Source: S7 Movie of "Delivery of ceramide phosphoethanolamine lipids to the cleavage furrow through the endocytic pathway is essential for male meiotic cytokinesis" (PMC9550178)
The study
The authors use fly mutants lacking CPE synthase (cpes), the enzyme that makes CPE, and film isolated spermatocyte cysts in culture medium to ask what this lipid does during meiotic cell division.

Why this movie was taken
It belongs to a set of three genotypes (control, cpes mutant, and mutant with the enzyme put back) filmed with the same markers. This is the third: Tub-Gal4 drives UAS-CPES in the cpes mutant background. Green is PLCδ-PH-EGFP, also driven by Tub-Gal4, which binds the lipid PI(4,5)P2 at the plasma membrane. Red/orange is Feo-mCherry, a microtubule cross-linking protein that marks the central spindle; the methods say it is in the nucleus in interphase. The caption calls the cyst intact and in meiosis I. Single-panel 3D view from spinning disk confocal stacks (about 80 slices, 0.5 µm apart), one every 2 min; the printed clock runs from 0 to about 96 min. Scale bar at lower left, apparently 10 µm.

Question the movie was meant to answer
Where are the PI(4,5)P2 marker and the central spindle marker over time, and how do these cells behave during meiosis I when CPE synthase is supplied?

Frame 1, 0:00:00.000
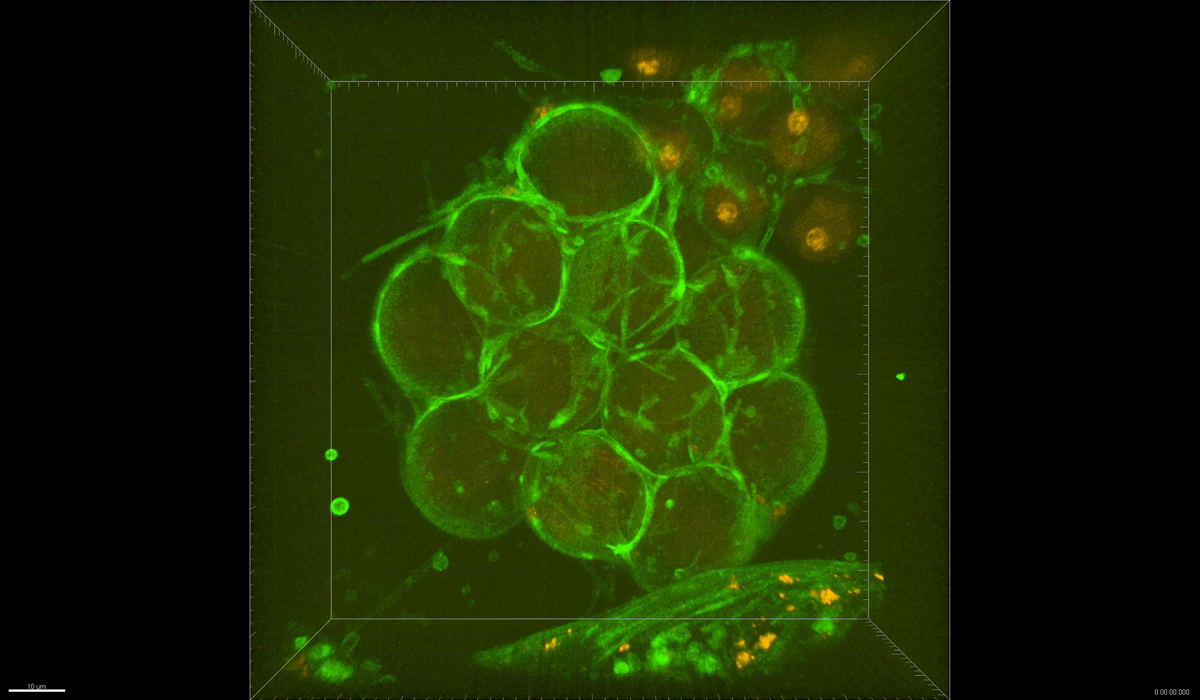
This is a cyst of primary spermatocytes, sister germ cells that normally number 16, stay joined by ring canals, are wrapped by two somatic cyst cells and enter meiosis nearly together. In a normal division, Feo cross-links antiparallel microtubules into a central spindle after chromosomes separate, and a furrow then closes around it, which demands new plasma membrane as well as actomyosin force. These cells lack their own CPE synthase but have it supplied by transgene, so the movie tests whether restoring the enzyme supports normal division.

The cyst appears to be past interphase but before cytokinesis. About eleven cells can be made out, roughly 20 µm across, rounded and without furrows; others are probably hidden behind them. Feo is spread faintly through them, whereas cells beside the cyst, probably younger spermatocytes, hold it in nuclei about 13 µm wide with a bright inner body, perhaps the nucleolus. That contrast suggests that nuclei in the cyst have released their Feo. In fly spermatocytes the nuclear envelope becomes fenestrated at this stage rather than dispersing (PMC8870657). One cell at the cyst edge already shows faint, aligned Feo fibres, perhaps early spindle microtubules, but no cell has a compact midzone band.

The PH reporter outlines every cell, placing PI(4,5)P2 at the plasma membrane. Its ribbons across cell faces may be membrane folds or the overlying cyst cells, since Tub-Gal4 is also active in somatic cells.

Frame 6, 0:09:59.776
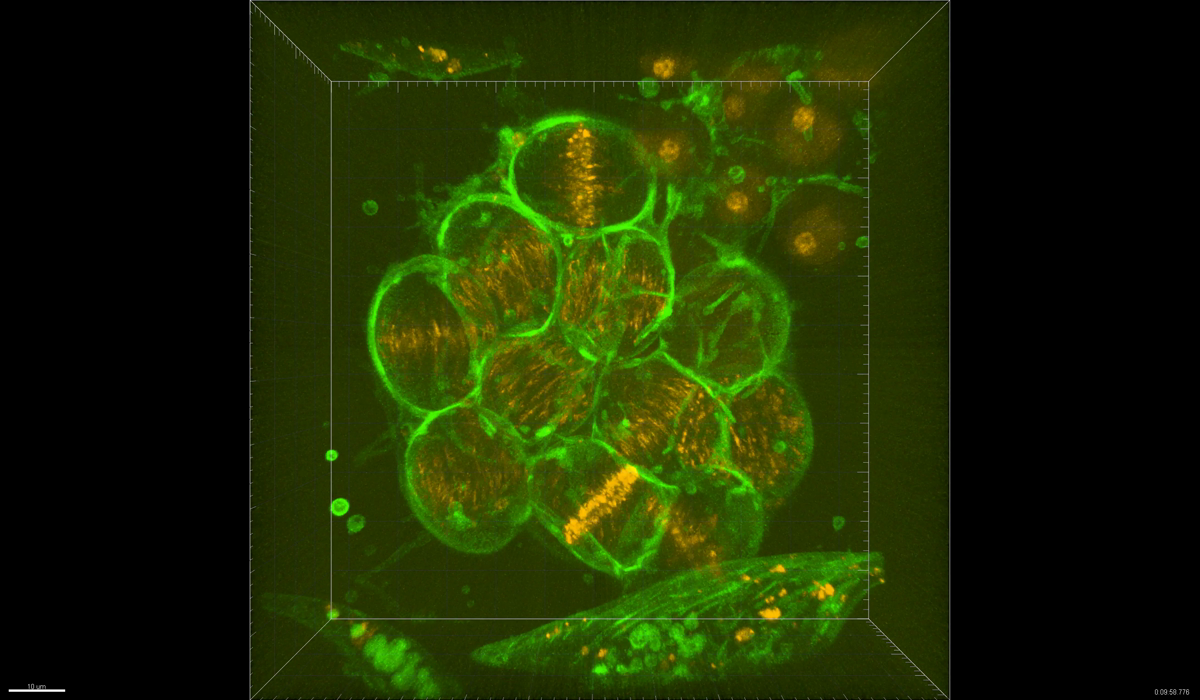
The spermatocytes are building central spindles nearly together, probably because they are passing into anaphase I. In other cells, falling Cdk1 activity at this transition lets Feo's relatives (the PRC1 family) bundle antiparallel microtubules, and the same switch would explain the change here. The leading cell is the one that had faint fibres at the start, so those were probably the first midzone bundles. Its Feo forms scattered parallel fibres by 2 min, a loose band by 4 min and a dense plate spanning the cell by 10 min, as overlaps shorten, align and recruit more Feo.

An adjacent cell follows by about 4 min and the distant top cell by 6 min; most others gain fibres at 8–10 min, while one still shows almost none. Ring canals may share the cell-cycle signal, but this order is no simple neighbour-to-neighbour wave. The younger cells keep Feo nuclear.

PI(4,5)P2 still surrounds each cell, with no clear furrow, so midzone assembly precedes visible ingression.

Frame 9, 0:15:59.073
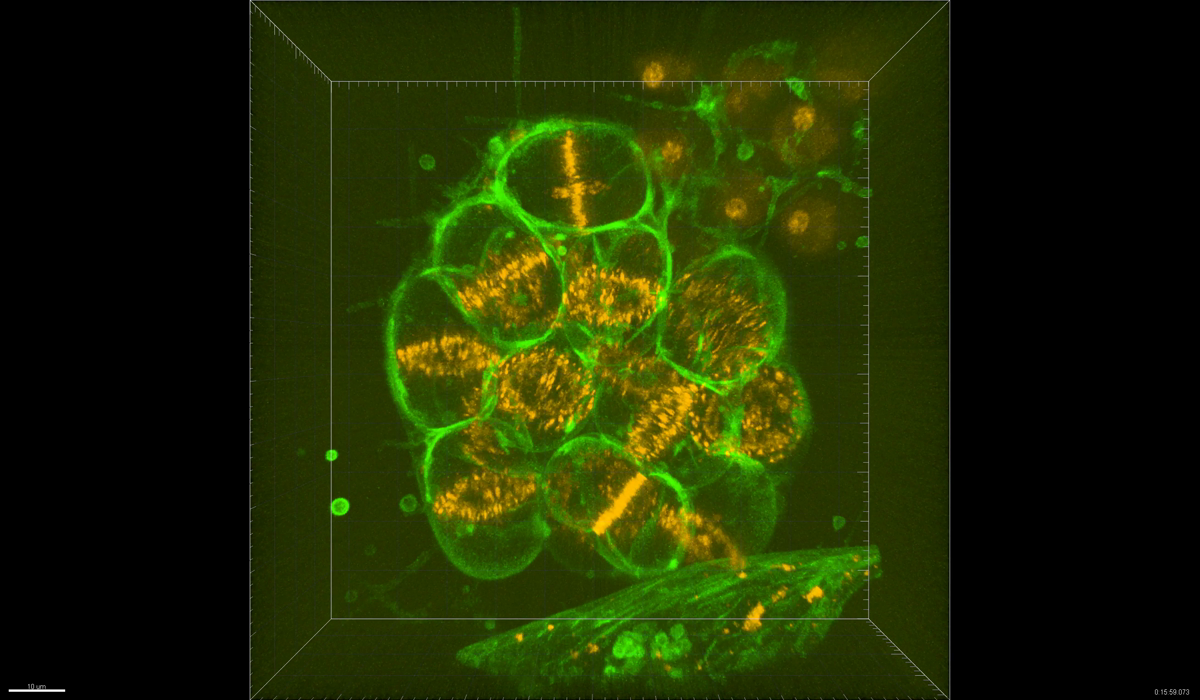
The leading spermatocyte has started cytokinesis while its sisters are still compacting their central spindles. Its Feo plate shrinks steadily from roughly 17 to 13 µm across and becomes denser, and the PI(4,5)P2-marked membrane bends inward at the plate's edges, leaving a rounded lobe on each side. A contractile ring, unlabelled here, probably drives this. In other fly spermatocytes, myosin gathers at the equator soon after peripheral microtubules touch the cortex; this needs Rho1 but not centralspindlin, which is needed later to maintain the ring (PMC4029619). The membrane follows the midzone inward without visible detachment.

In most sisters, scattered fibres shorten and brighten into bands, consistent with overlap sorting and more Feo binding. Some bands look like hollow rings, suggesting that peripheral bundles dominate. The top cell sharpens its plate but keeps a crosswise bar at mid-plate, perhaps interior microtubules, which in these cells run inside the fenestrated nuclear envelope and join the peripheral ones as the furrow ingresses (PMC8870657). It shows no clear furrow. Plate formation and ingression are therefore separable steps. The laggard cell gains clear fibres by 14 min, so it was late rather than blocked.

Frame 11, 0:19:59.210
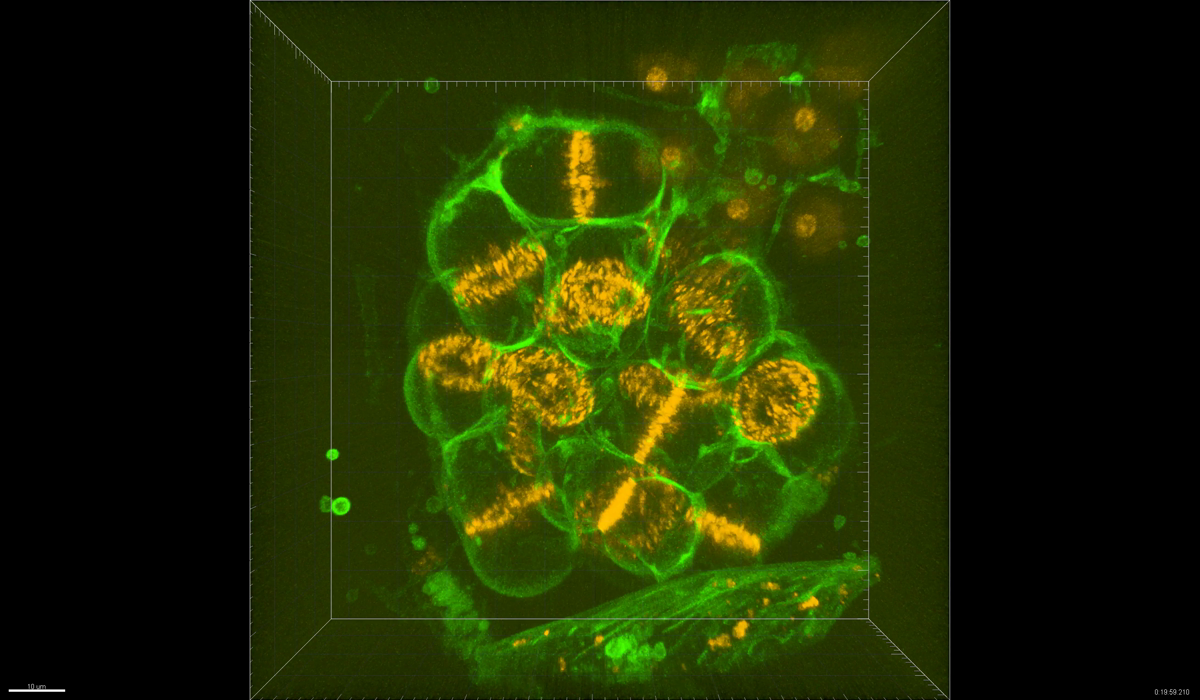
The sister spermatocytes are turning loose midzones into compact central spindles, while the leader keeps constricting. Its Feo plate narrows from about 13 to 11 µm, continuing the earlier decline, with PI(4,5)P2-marked membrane still at its rim. The ring is therefore probably still closing, helped by membrane supply that this reporter cannot measure.

Feo in the central neighbour goes from a loose double band to a thin, dense plate, and the lower cells also sharpen theirs. Overlap shortening and Feo recruitment would explain this. The cyst tilts between 18 and 20 min, however, so some apparent thinning is a change of viewing angle. That tilt also turns some bands into broad, speckled rings, supporting disc-like arrays with dense rims. The top cell's crosswise bar mostly disappears, perhaps as its bundles join the plate, though tilt could hide it.

The laggard gathers its fibres into thicker clusters but remains least organised. Most sisters still lack a clear furrow.

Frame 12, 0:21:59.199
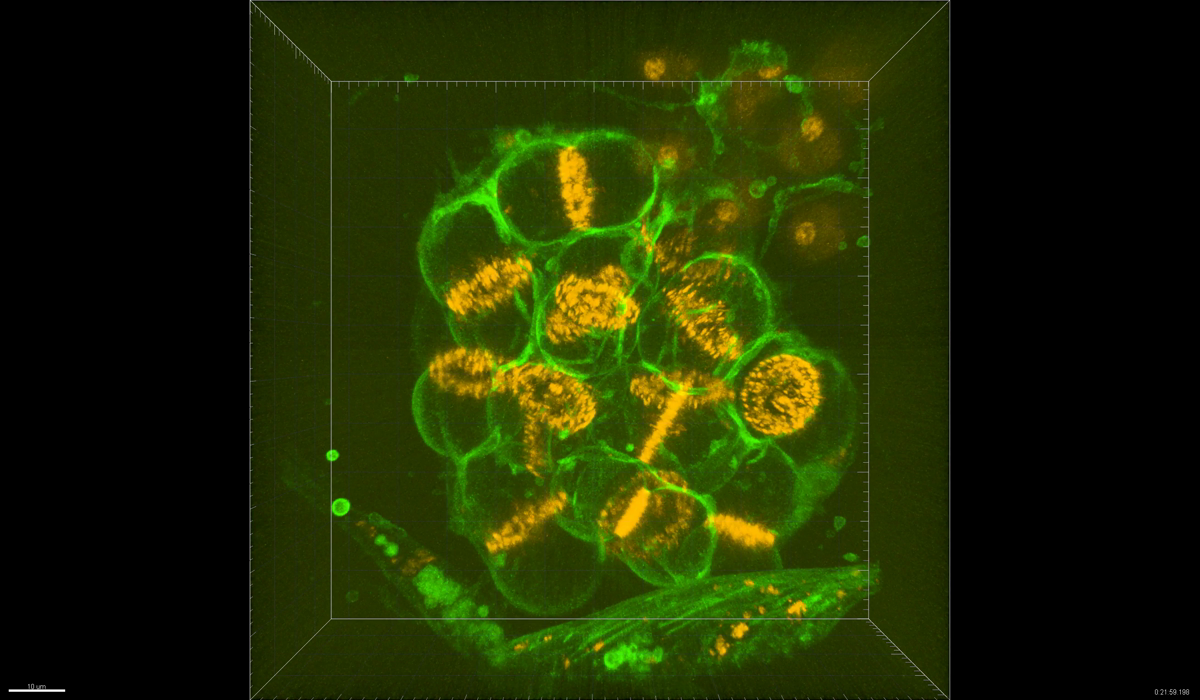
Cytokinesis is probably spreading from the leader to its sisters. The top cell's Feo plate shortens from about 16 to 14 µm, and the PI(4,5)P2-marked membrane, nearly flat beneath it at 20 min, now bends inward at the plate between two rounder lobes. That looks like an early furrow, with a contractile ring probably pulling membrane in where midzone bundles meet the cortex. The plates of the central neighbour and the lower-edge cell also narrow by about 1–2 µm, while the leader's stays near 10 µm, too small a change to judge its rate. The cyst is still tilting, so the broader top plate need not mean that its overlaps have lengthened.

In the cell seen end-on, Feo speckles now fill much of the formerly hollow ring, probably as interior bundles gather or rotate into view. The laggard's fibres form a more continuous band, which supports delayed assembly rather than failure. Constriction therefore starts cell by cell, despite near-synchronous midzone formation.

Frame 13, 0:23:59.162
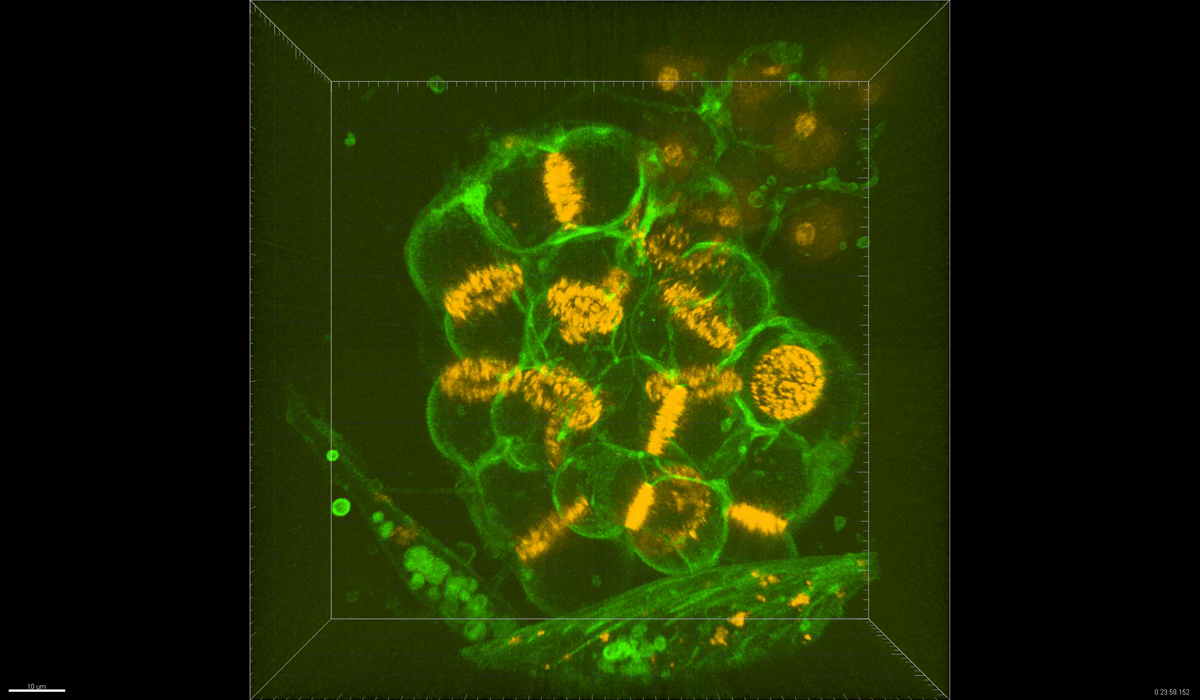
The spermatocytes are compacting and drawing in their midzones across the cyst, with cytokinesis becoming clear in several. In the leader, PI(4,5)P2-marked membrane now outlines two rounded daughter lobes meeting at the ends of a roughly 9 µm Feo plate, so the furrow continues to close without visible membrane detachment. The central neighbour's plate narrows from about 14 to 12 µm and the lower-edge cell's from about 12 to 10.5 µm, probably as constriction pushes peripheral bundles inward. Their plates also look thicker, probably because the cyst is still tilting rather than because overlaps are lengthening.

The end-on cell is the better test: its Feo disc shrinks by about a tenth in both directions, which tilt alone would not produce, while its centre fills in. Interior bundles are therefore probably gathering or recruiting Feo as the whole array contracts.

The laggard's fibres tighten into a thicker band, still without a clear furrow. The younger cells keep Feo nuclear.

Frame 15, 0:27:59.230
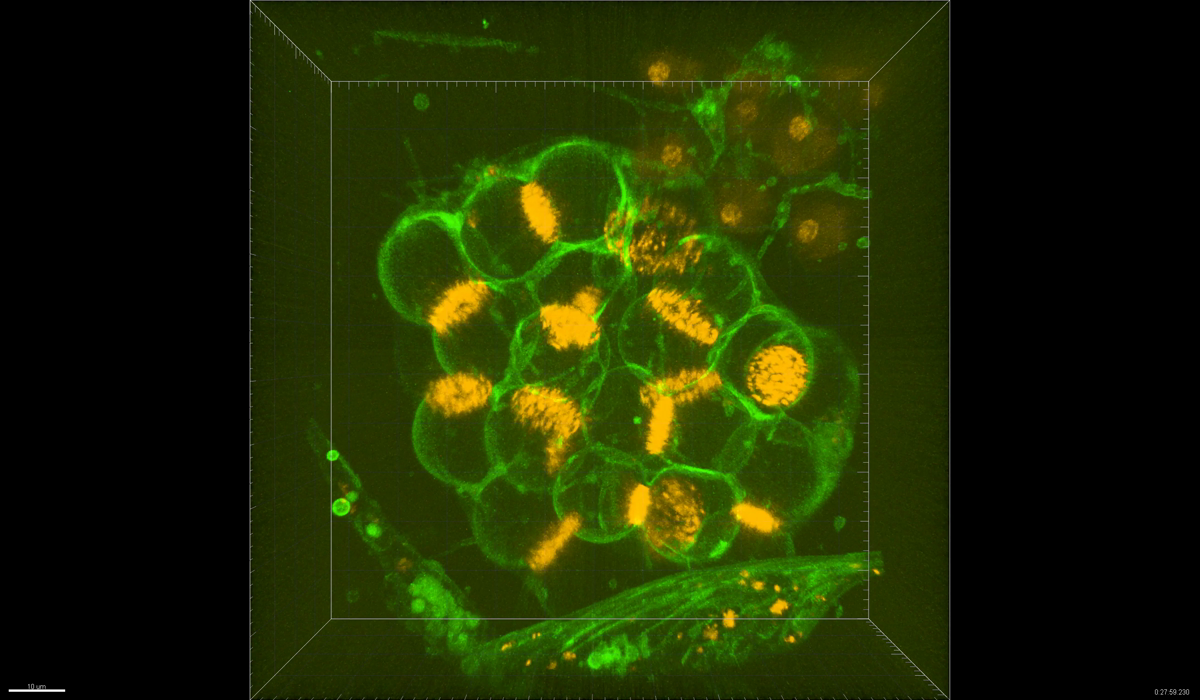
Cytokinesis has become general across the cyst. Most spermatocytes are now drawing in their midzones together, probably because contractile rings close around bundles that are already organised. Feo plates narrow by about a fifth in 4 min: leader about 9 to 7 µm, central neighbour 12–13 to 10 µm, lower-edge cell 11 to 9 µm, top cell 14 to 11 µm. The end-on disc shrinks about equally in both directions, roughly 13 to 10.5 µm, so this is real constriction rather than tilt. PI(4,5)P2-marked membrane now bends in at the plate ends of the top and upper-left cells, between rounded daughter lobes, with no visible regression.

The overlapping cell beside the leader turns its loose Feo ring into a smaller speckled disc, so interior bundles are probably being gathered in. The cell nearest the younger spermatocytes still has scattered bundles.

About 16 midzones can now be distinguished, some overlapping, which fits a complete cyst with several cells lying behind those first visible.

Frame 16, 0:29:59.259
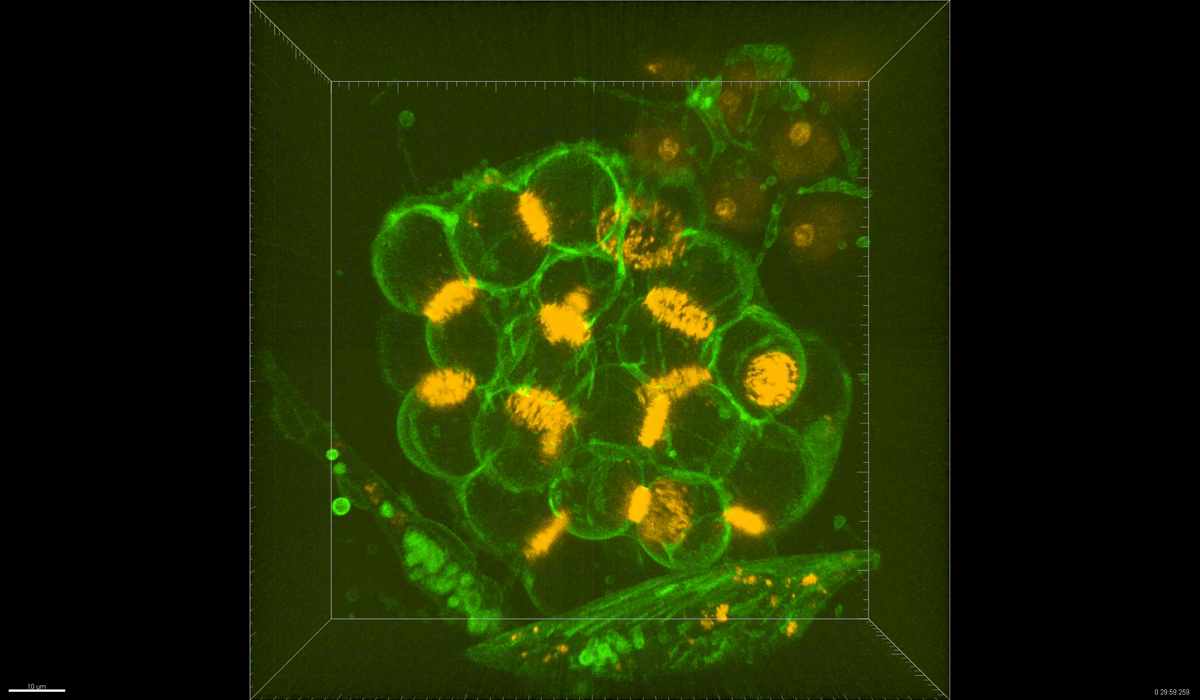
The spermatocytes keep constricting together. Feo plates narrow by roughly a tenth in 2 min, about the pace of the previous 4 min: central neighbour from about 10.5 to 9.5 µm, top cell 11.5 to 10 µm, lower-edge cell by 1–2 µm. The end-on disc again shrinks in both directions, from about 10.5 to 9.5 µm, so rings are probably still closing. The leader goes only from about 7 to 6.5 µm, too little to say whether it is slowing.

PI(4,5)P2-marked membrane stays at the plate edges as they move in, and the top cell's daughter lobes grow rounder, with the furrow between them more distinct. The lower-edge cell's outer lobe can now be traced as well. With CPE synthase supplied, membrane and midzone therefore remain coupled so far, though no cell has finished.

The cell nearest the younger spermatocytes draws its scattered bundles into a region about a tenth narrower, so it is probably still organising its midzone, several steps behind its sisters.

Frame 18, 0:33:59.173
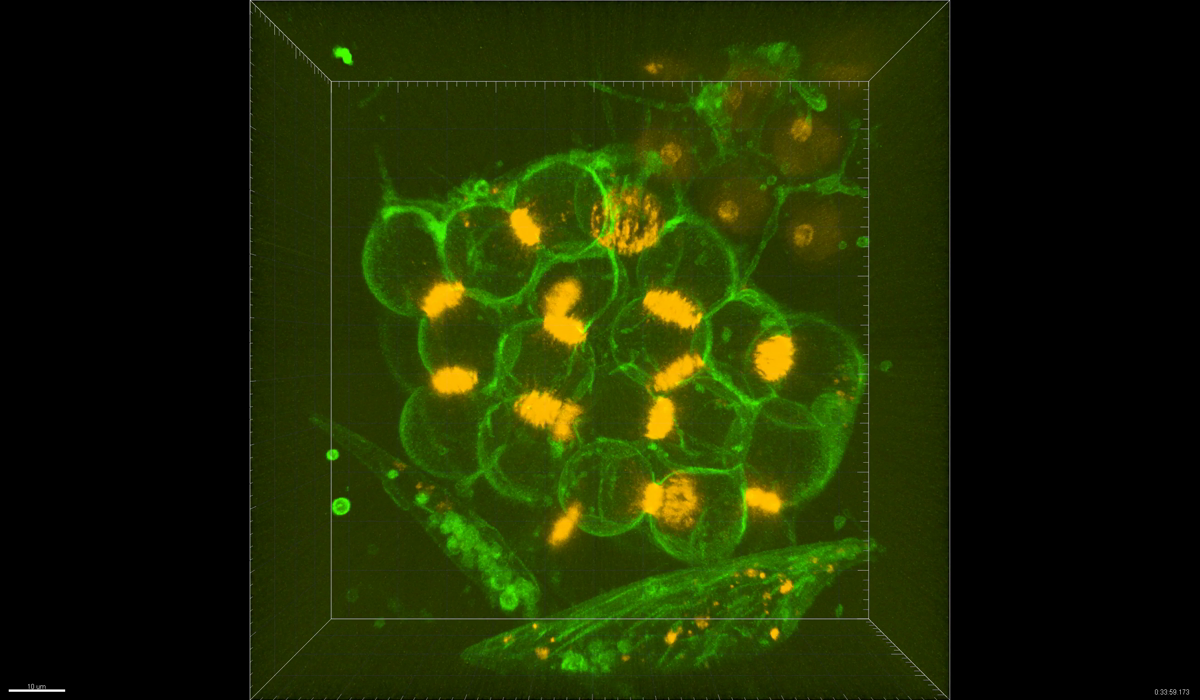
The spermatocytes keep closing their furrows while the central spindles are squeezed into denser bundles. Over 4 min, Feo plates narrow by roughly a fifth in the top cell (10 to 8 µm) and central neighbour (9.5 to 7.5 µm). The end-on disc also shrinks both ways, though unequally, so tilt probably adds to real constriction there. Gaps between bundles fill in, notably in the midzone next to the end-on cell, as bundles are packed together and perhaps bind more Feo.

The leader narrows only from about 6.5 to 6 µm, so it may be slowing as its ring meets compacted microtubules. Its PI(4,5)P2-marked membrane still pinches to both ends of the plate between two round lobes, with no sign of regression. The lower-edge cell's membrane is now too faint to judge.

The cell nearest the younger spermatocytes gathers its scattered Feo into aligned bundles around a smaller array, about 15 to 12 µm across. It remains late, but it is progressing.

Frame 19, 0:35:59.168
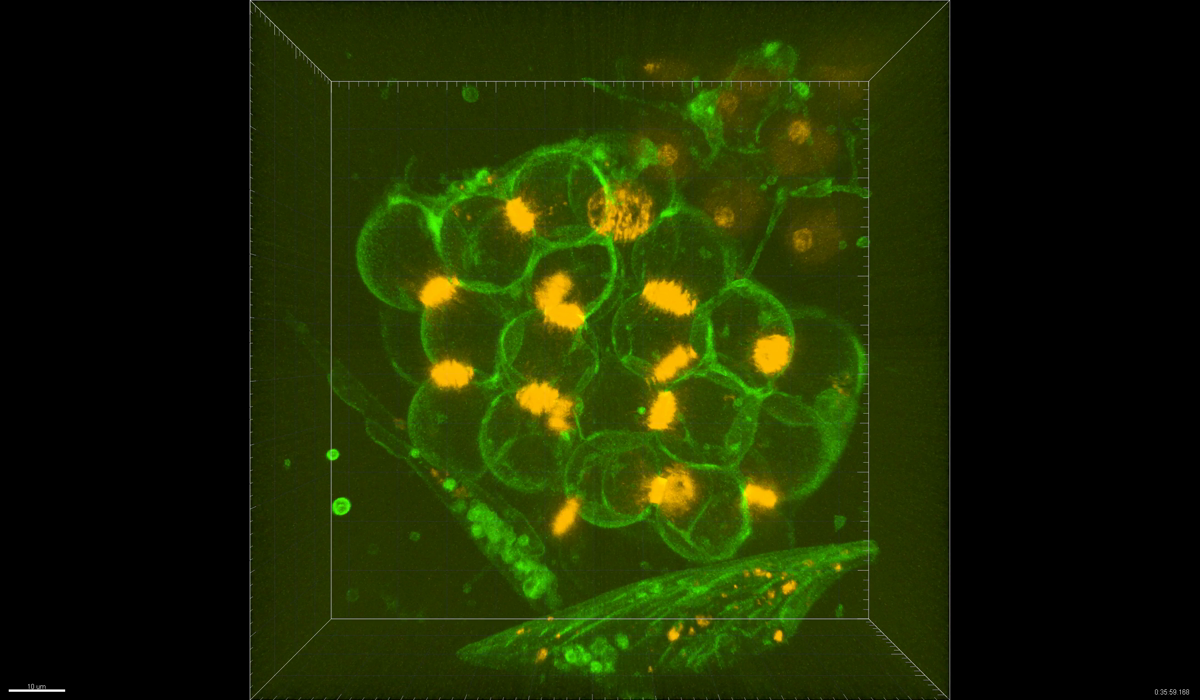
The spermatocytes keep constricting at a similar pace, with no sign of failing furrows. Many Feo plates narrow by about a tenth in 2 min: one broad midzone in the cyst centre, that of the laggard, goes from about 10 to 9 µm, and the end-on disc shrinks in both directions, from about 8 to 7 µm along its longer axis. Contractile rings are therefore probably still packing the bundles together. PI(4,5)P2-marked membrane stays beside the plate ends between rounded lobes where it can be traced. The leader changes too little to measure, which fits the suspected slowing.

The end-on disc is filled to its centre, although its signal is too bright in the display to show differences in density. The overlapping cell's disc beside the leader keeps a dim central gap. Midzones therefore differ in how far their interior fills as they compact, though slight rotation could expose or hide a gap.

The cell nearest the younger spermatocytes draws its scattered bundles into a rounder, smaller array about 11 µm across with a brighter rim, partly from a changed view. It remains the least compact.

